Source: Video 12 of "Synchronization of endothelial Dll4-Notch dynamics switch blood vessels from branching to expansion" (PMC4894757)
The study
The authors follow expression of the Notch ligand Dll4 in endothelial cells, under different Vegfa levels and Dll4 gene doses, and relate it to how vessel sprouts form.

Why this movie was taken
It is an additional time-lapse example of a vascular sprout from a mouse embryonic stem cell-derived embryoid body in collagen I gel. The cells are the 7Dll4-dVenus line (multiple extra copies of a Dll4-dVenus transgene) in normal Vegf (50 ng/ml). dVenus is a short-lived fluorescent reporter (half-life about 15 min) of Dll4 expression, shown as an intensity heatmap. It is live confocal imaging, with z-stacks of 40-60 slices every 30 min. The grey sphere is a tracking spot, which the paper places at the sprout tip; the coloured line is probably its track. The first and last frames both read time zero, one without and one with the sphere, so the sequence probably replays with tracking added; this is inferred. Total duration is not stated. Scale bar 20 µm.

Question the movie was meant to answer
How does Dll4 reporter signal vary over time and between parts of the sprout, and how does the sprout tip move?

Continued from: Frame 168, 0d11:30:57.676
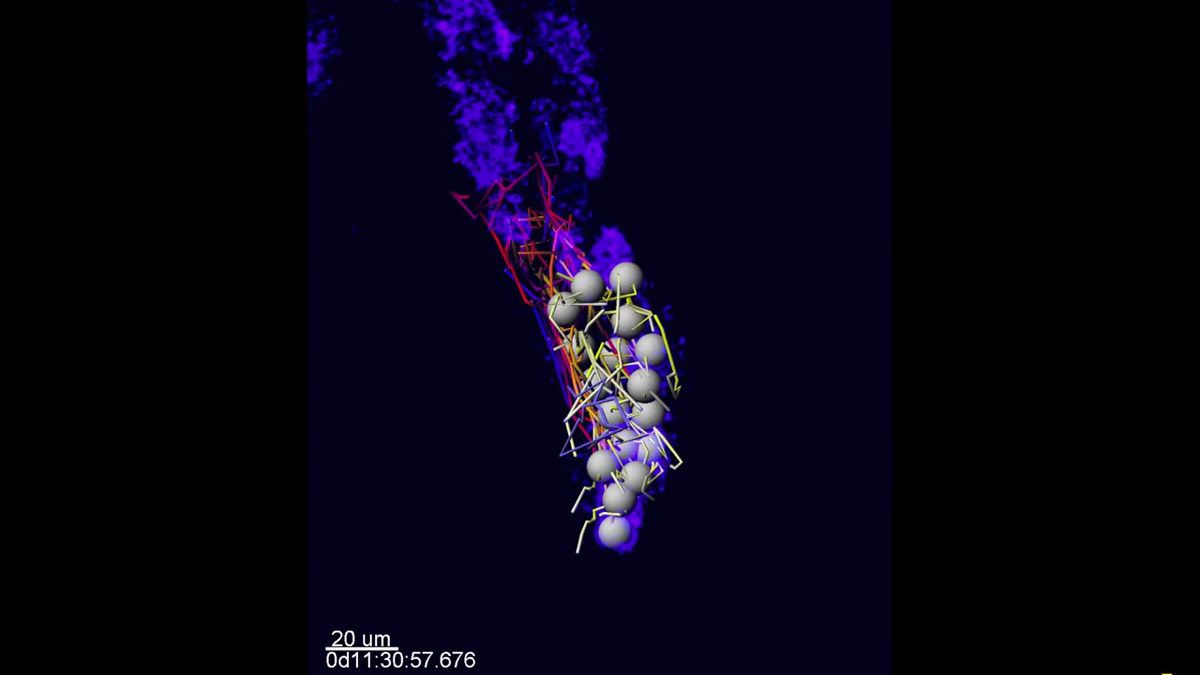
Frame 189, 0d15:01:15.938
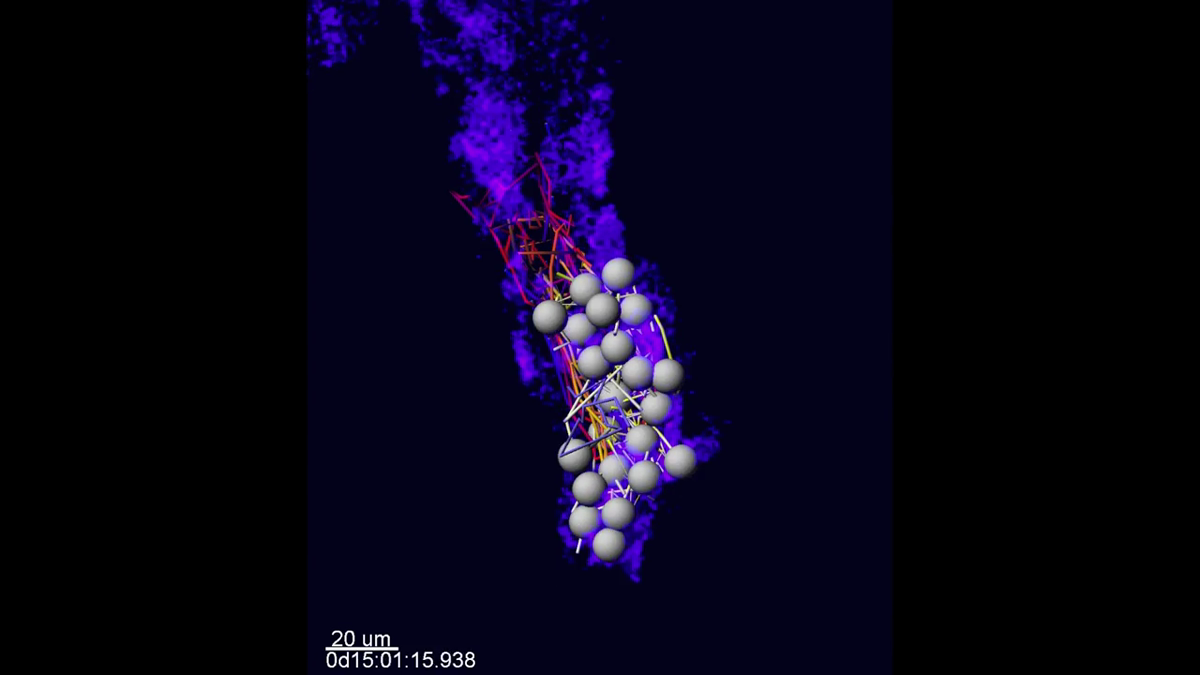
The sprout's front has nearly stopped, and its Dll4-expressing region fills in and widens instead of lengthening. The foremost sphere gains only about 3–4 µm and the rearmost spheres stay almost in place, in contrast to the group advance before 10.5 hours. Within that 70–75 µm stretch the spheres increase from roughly 17 to 22 and spread across about 35 µm instead of 25. This probably reflects new or separating dVenus patches as followers arrive and change shape, not that many new cells, and spots hidden behind others could inflate the change.

Most of the outward spread is reached by 13 hours, when a sphere marks the bulging outer follower about 7 µm farther out than any did at 11.5. After 14.5 hours one sphere nearer the front steps about 7 µm sideways with the lateral process, whose reporter extends beyond it, and this brings the outer limit only about 1 µm farther. At the rear, spheres also mark the inner flank beside the broken trail, but much of the trail remains untracked.

The weak group beside the stalk regains signal by 15 hours, so short-lived dVenus shows Dll4 expression persisting away from the front too, unless these cells simply moved into view.

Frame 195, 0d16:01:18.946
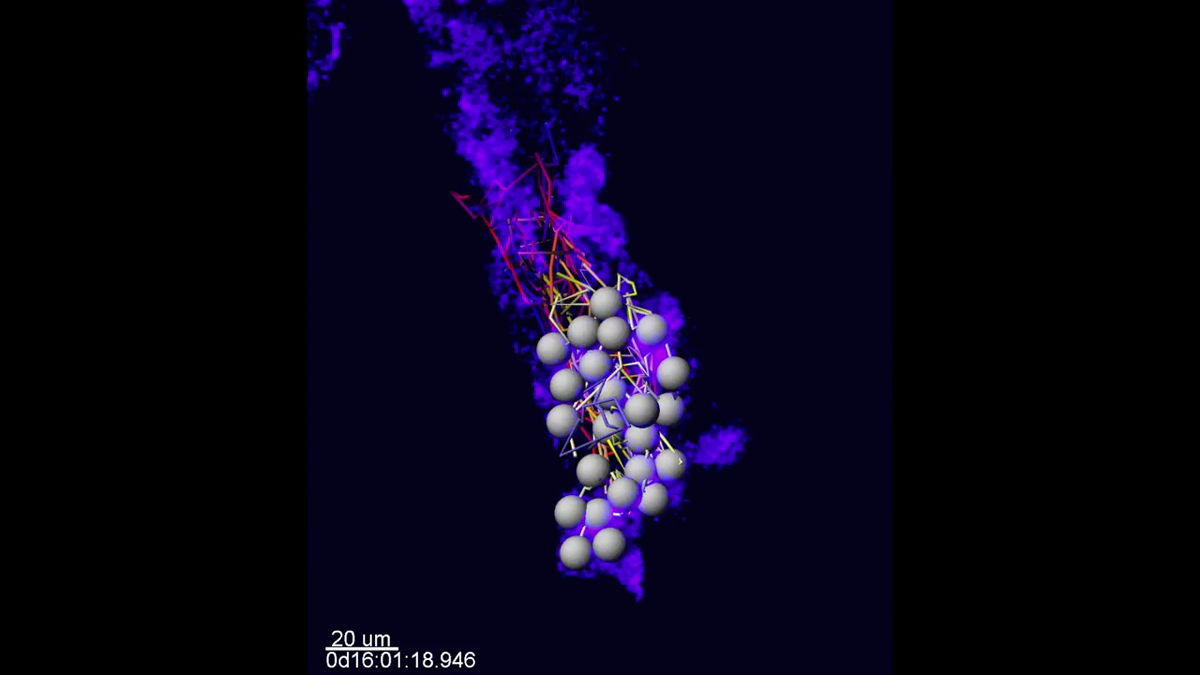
The cells behind the tip close up while one side of the front stands still and the other side edges forward. The marked stretch shortens by roughly 5–7 µm to about 70 µm. Of the two foremost spheres, the outer one hardly moves, while the one on the inner flank gains about 9 µm and draws just ahead of it. This probably means two parts of the front, or two cells, move independently. None of the spheres follows the leading spike, so the spots miss the process reaching farthest into the collagen. The rear boundary of the spheres moves about 8 µm forward, in step with the rear of the bright follower. Part of that is probably spot reassignment, because one rear sphere vanishes by 15.5 hours and the inner one steps back before advancing.

The spheres line up along the inner flank as the Dll4-expressing trail merges there, which weakly supports a follower cell or process joining. The patch separated from the lateral process carries no sphere, while its neighbouring sphere slips about 2–3 µm inward, so the tracks do not resolve its origin.

The stalk's joining and lengthening strands also go untracked. Short-lived dVenus therefore shows recent Dll4 expression across more of the sprout than the tracks cover, without a stable tip peak.

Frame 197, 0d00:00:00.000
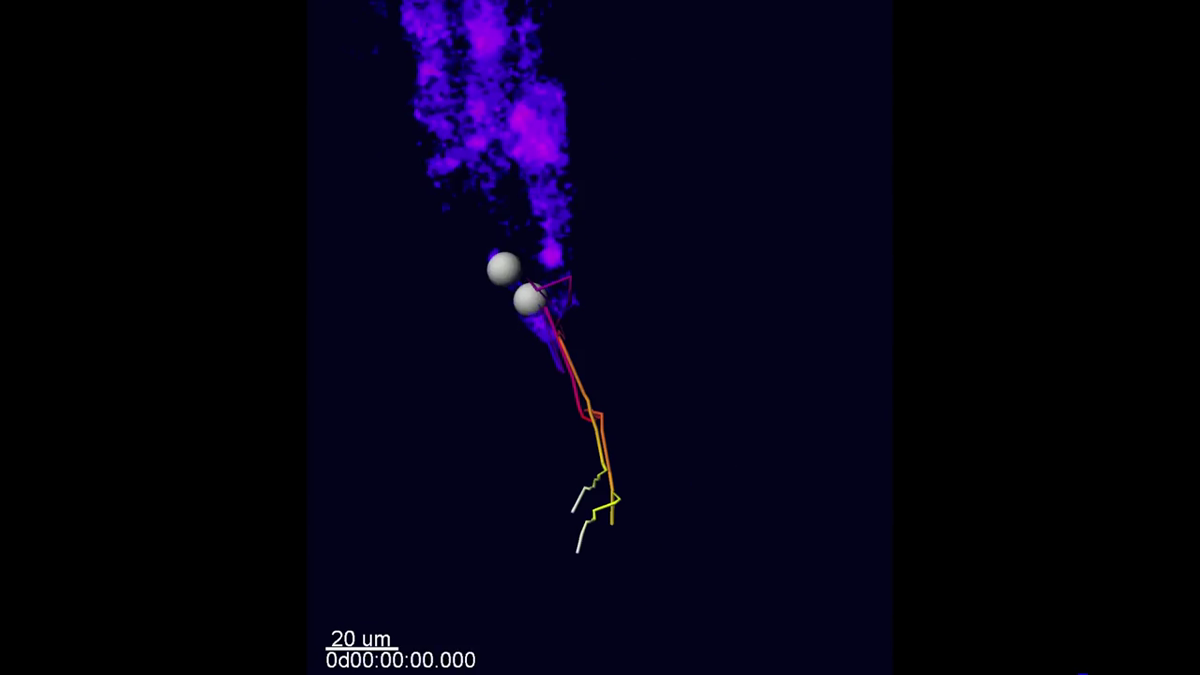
The sequence again returns to time zero, so the sprout has not retracted; the opening Dll4 pattern is shown with tracking limited to the leading region. Two spheres mark weakly expressing material near the front, while the strongest reporter lies behind them, so these cells are followed for their position, not for peak Dll4. The foremost sphere nevertheless sits about 14 µm behind the end of the reporter, so neither marks the extreme tip.

Two paths end where the two inner-flank spheres stood at 16 hours, nearly 70 µm ahead, averaging about 4–5 µm per hour if they are continuous. They share a narrow corridor, with longer forward runs broken by sideways jogs and clusters of short steps. One path also reaches forward, doubles back about 8 µm and then steps sideways before its final advance. This fits leading cells that advance and then probe, withdraw or stall, and suggests that much of the earlier crowded wandering came from spots behind them.

The spots begin and end about 11 µm apart, so they could mark one elongated cell or two travelling together. With 30 minutes between images, unbroken leadership by one cell remains unproven.

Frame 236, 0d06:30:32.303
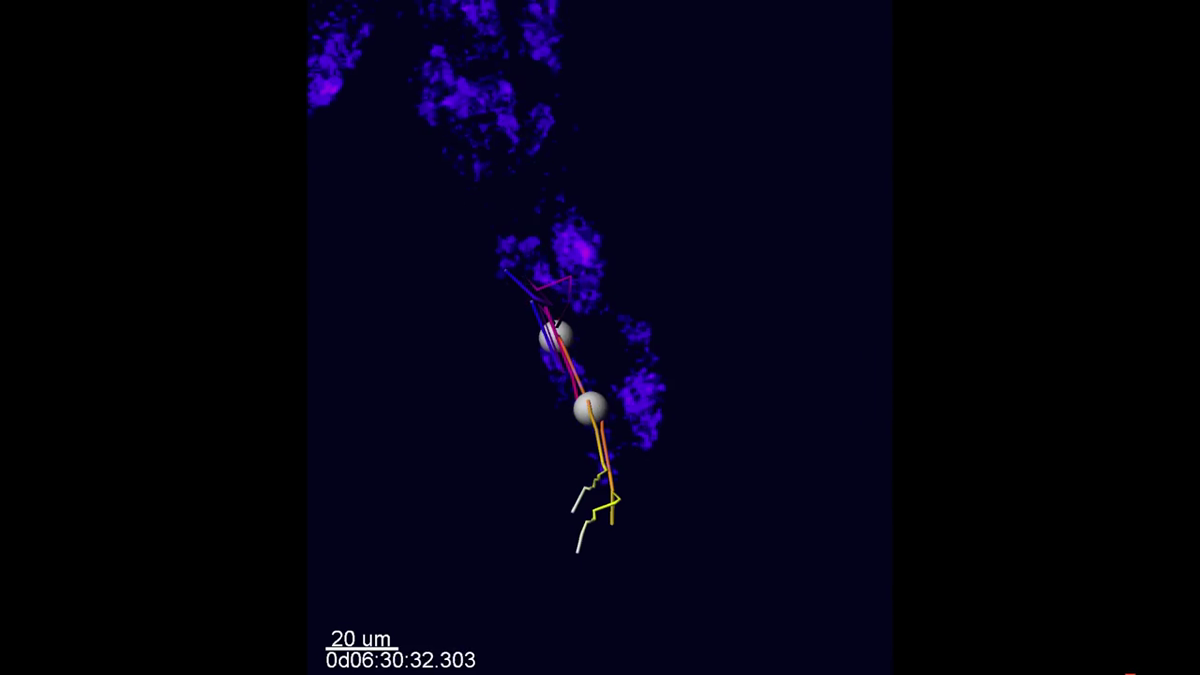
The leading region advances by lengthening first and letting its rear follow, though not smoothly. The foremost sphere gains about 22 µm in the first hour, mostly in its first half, and drops back to within about 3 µm of its start by 1.5 hours. It stays far back through 2.5 hours, then moves forward again until four. The gap between the two spheres goes from about 11 to 20 µm, back to 10, and peaks near 29. After four hours the front stalls and slips slightly back, while the rear sphere creeps on about 5 µm, so the gap narrows to about 22. This probably reflects an elongated cell extending a process and then drawing up its rear, although two neighbouring cells could move this way.

Reporter stays weak around these spheres, and the foremost one lies about 20 µm behind the farthest faint reporter at 6.5 hours, so it follows a region near the tip, not its extreme end. The untracked rival beside them is stronger and reaches beyond the foremost sphere from 4.5 hours. Leading position and Dll4 level are therefore separable here. At 2.5–3 hours the rear sphere jogs to the strong follower patch and back, probably a spot reassignment.

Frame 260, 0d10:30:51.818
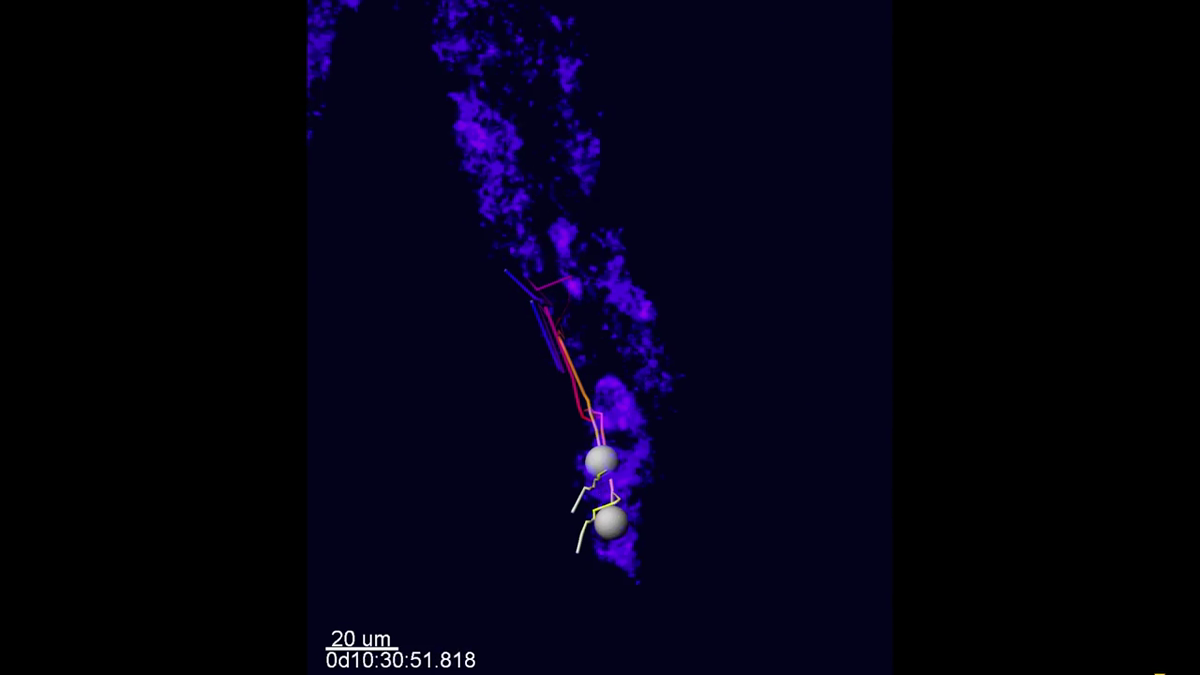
The leader now moves as a unit, unlike its earlier extend-then-catch-up advance. Both spheres barely move until 7.5 hours, then each gains about 16–17 µm by 8.5 with their gap near 22–23 µm. After a short pause they advance again, and by 10.5 hours the rear has closed the gap to about 17 µm. Over four hours they gain roughly 32–37 µm, which fits one elongated cell translocating and then drawing up its rear, or two cells travelling together.

The biggest step comes while reporter around the spheres is still weak; the strand fills mainly from 9 hours. With dVenus so short-lived, Dll4 expression probably rose during or after the advance, so high Dll4 does not seem to be needed to start it. The foremost signal moved only about 10 µm by 8.5 hours, however, so some of that step is probably spot recentring.

The rival does not advance with them, so it is overtaken more than it retreats. Afterwards its signal becomes hard to separate from the leader's, leaving its fate unresolved.

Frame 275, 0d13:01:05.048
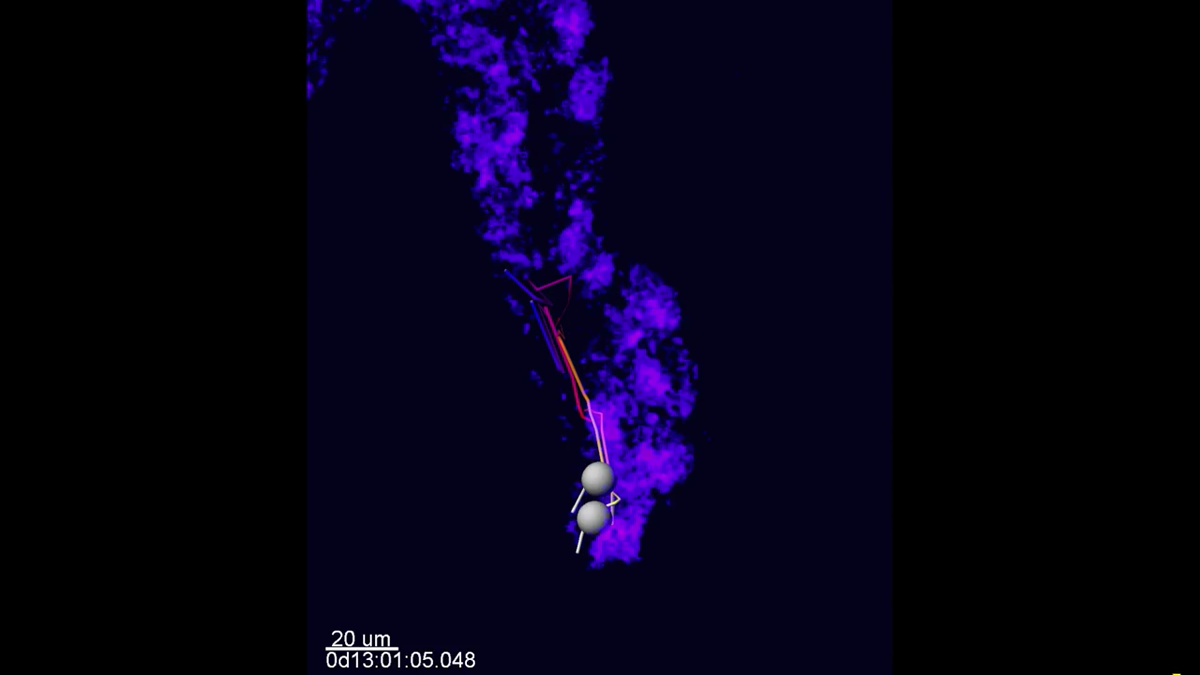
The leader shortens by drawing its front back, then re-extends along a slightly different line. By 11 hours the foremost sphere retreats 8–9 µm while the rear one stays put, halving their gap to about 8 µm. The front regains nearly all of that by 13 hours, and the rear creeps on 4–5 µm. The leading reporter withdraws too, so at least part of this is probably real retraction or loss of Dll4 signal at the front, not just spot recentring. The still rear sphere weakens my earlier idea that the cell body was pulled forward, unless it marks mid-cell.

Between 12 and 12.5 hours the front sphere steps about 6 µm sideways to the inner flank, while the strongest leading reporter stays on the other side. A different patch may have been picked up, so continuity of one leader is less secure here.

Untracked followers supply most of the widening: by 13 hours their patches link with the leader, so Dll4 expression spreads without net forward invasion.

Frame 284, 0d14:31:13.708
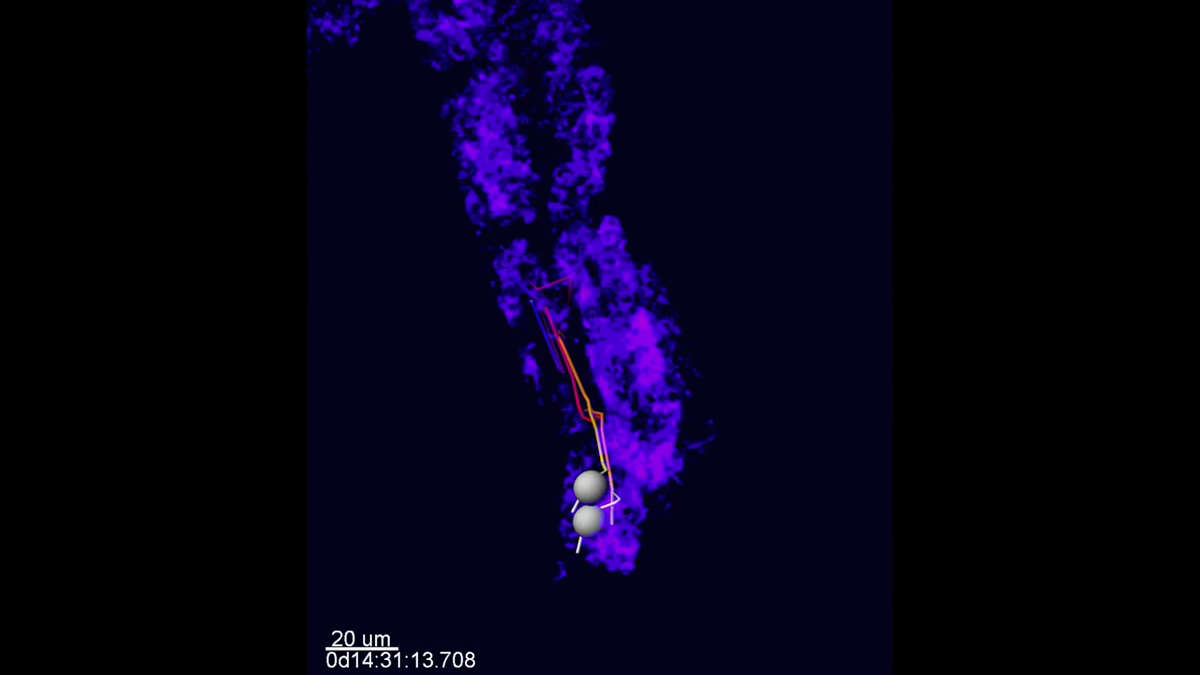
The tip cell, or pair, idles while drawing its tracked rear closer. Both spheres stay nearly still until 13.5 hours; by 14 the rear one moves about 2 µm forward, narrowing their gap from 11 to roughly 9 µm. The foremost reporter gains only about 2 µm, so there is little new invasion, and shifts this small could be spot recentring.

Weak Dll4 signal now surrounds the spheres on the inner flank, while stronger leading signal persists beside them. This makes it likelier that they mark a real low-expressing cell or process, but not that it is the cell tracked before 12 hours. Position at the front therefore still does not require the highest Dll4.

The untracked followers change most: their reporter joins into a broad sheet by 14 hours, then peaks farther back from the tip. On the inner side, the trail's signal separates from the stalk strand by 14.5 hours, probably as a cell pulls free or as Dll4 falls in a connecting process.

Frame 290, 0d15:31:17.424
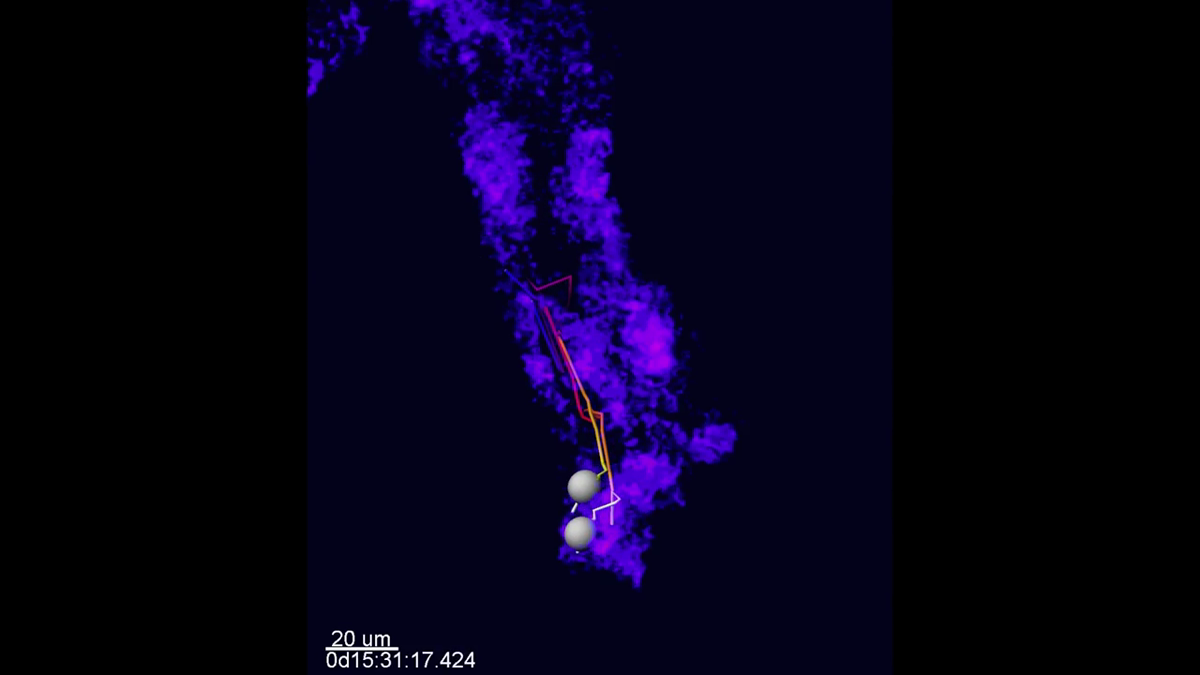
The tracked tip re-extends slightly while the rest of the front explores in other directions. Both spheres stay nearly still until 15 hours. In the last half hour the foremost moves about 3 µm forward and the rear one does not follow, so the gap widens from 9 to about 13 µm. This resembles the early extend-first pattern on a smaller scale, although separation of two cells or spot recentring could produce it.

The untracked forward spike gains 3–4 µm, and the lateral process reaches out from the opposite flank before its patch separates. The spheres therefore sample only one part of a front that is probably probing the collagen at several points.

Behind the front, followers keep moving: the lagging stalk cell's rear advances about 16 µm, mostly after 15 hours, and its signal joins the strand ahead. The inner trail strengthens and weak signal again approaches the stalk strand, so its separation at 14.5 hours need not mean a cell pulled free. The brightest Dll4 reporter remains in the outer follower, not beside the tracked tip.

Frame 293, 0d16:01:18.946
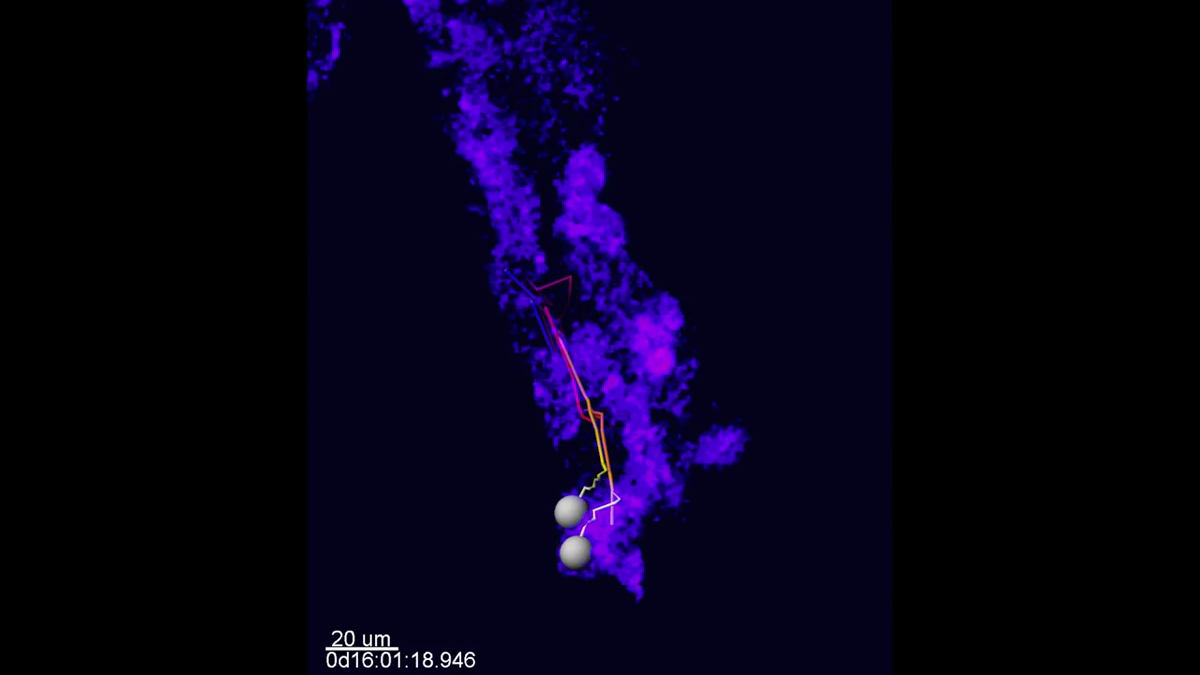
The tracked front region moves forward again, and this time its rear follows at once instead of lagging. The foremost sphere gains 5–6 µm and the rear one about 8 µm, angled toward the inner flank, so their gap narrows from 13 to about 11 µm. The reporter edge beside them advances about 5 µm too, supporting real movement. This fits one cell extending and then drawing up its rear, or two cells travelling together. The untracked spike gains 3–4 µm and still leads by about 13 µm.

Behind, the outer follower's signal now forms a broad bridge to the leader, probably as cells slide into contact. Both ends of the inner trail shift forward, roughly 8 µm at the front, which favours a migrating cell over one merely switching on Dll4. Short-lived dVenus remains brightest in the outer follower, so recent Dll4 expression still does not peak at the tip.

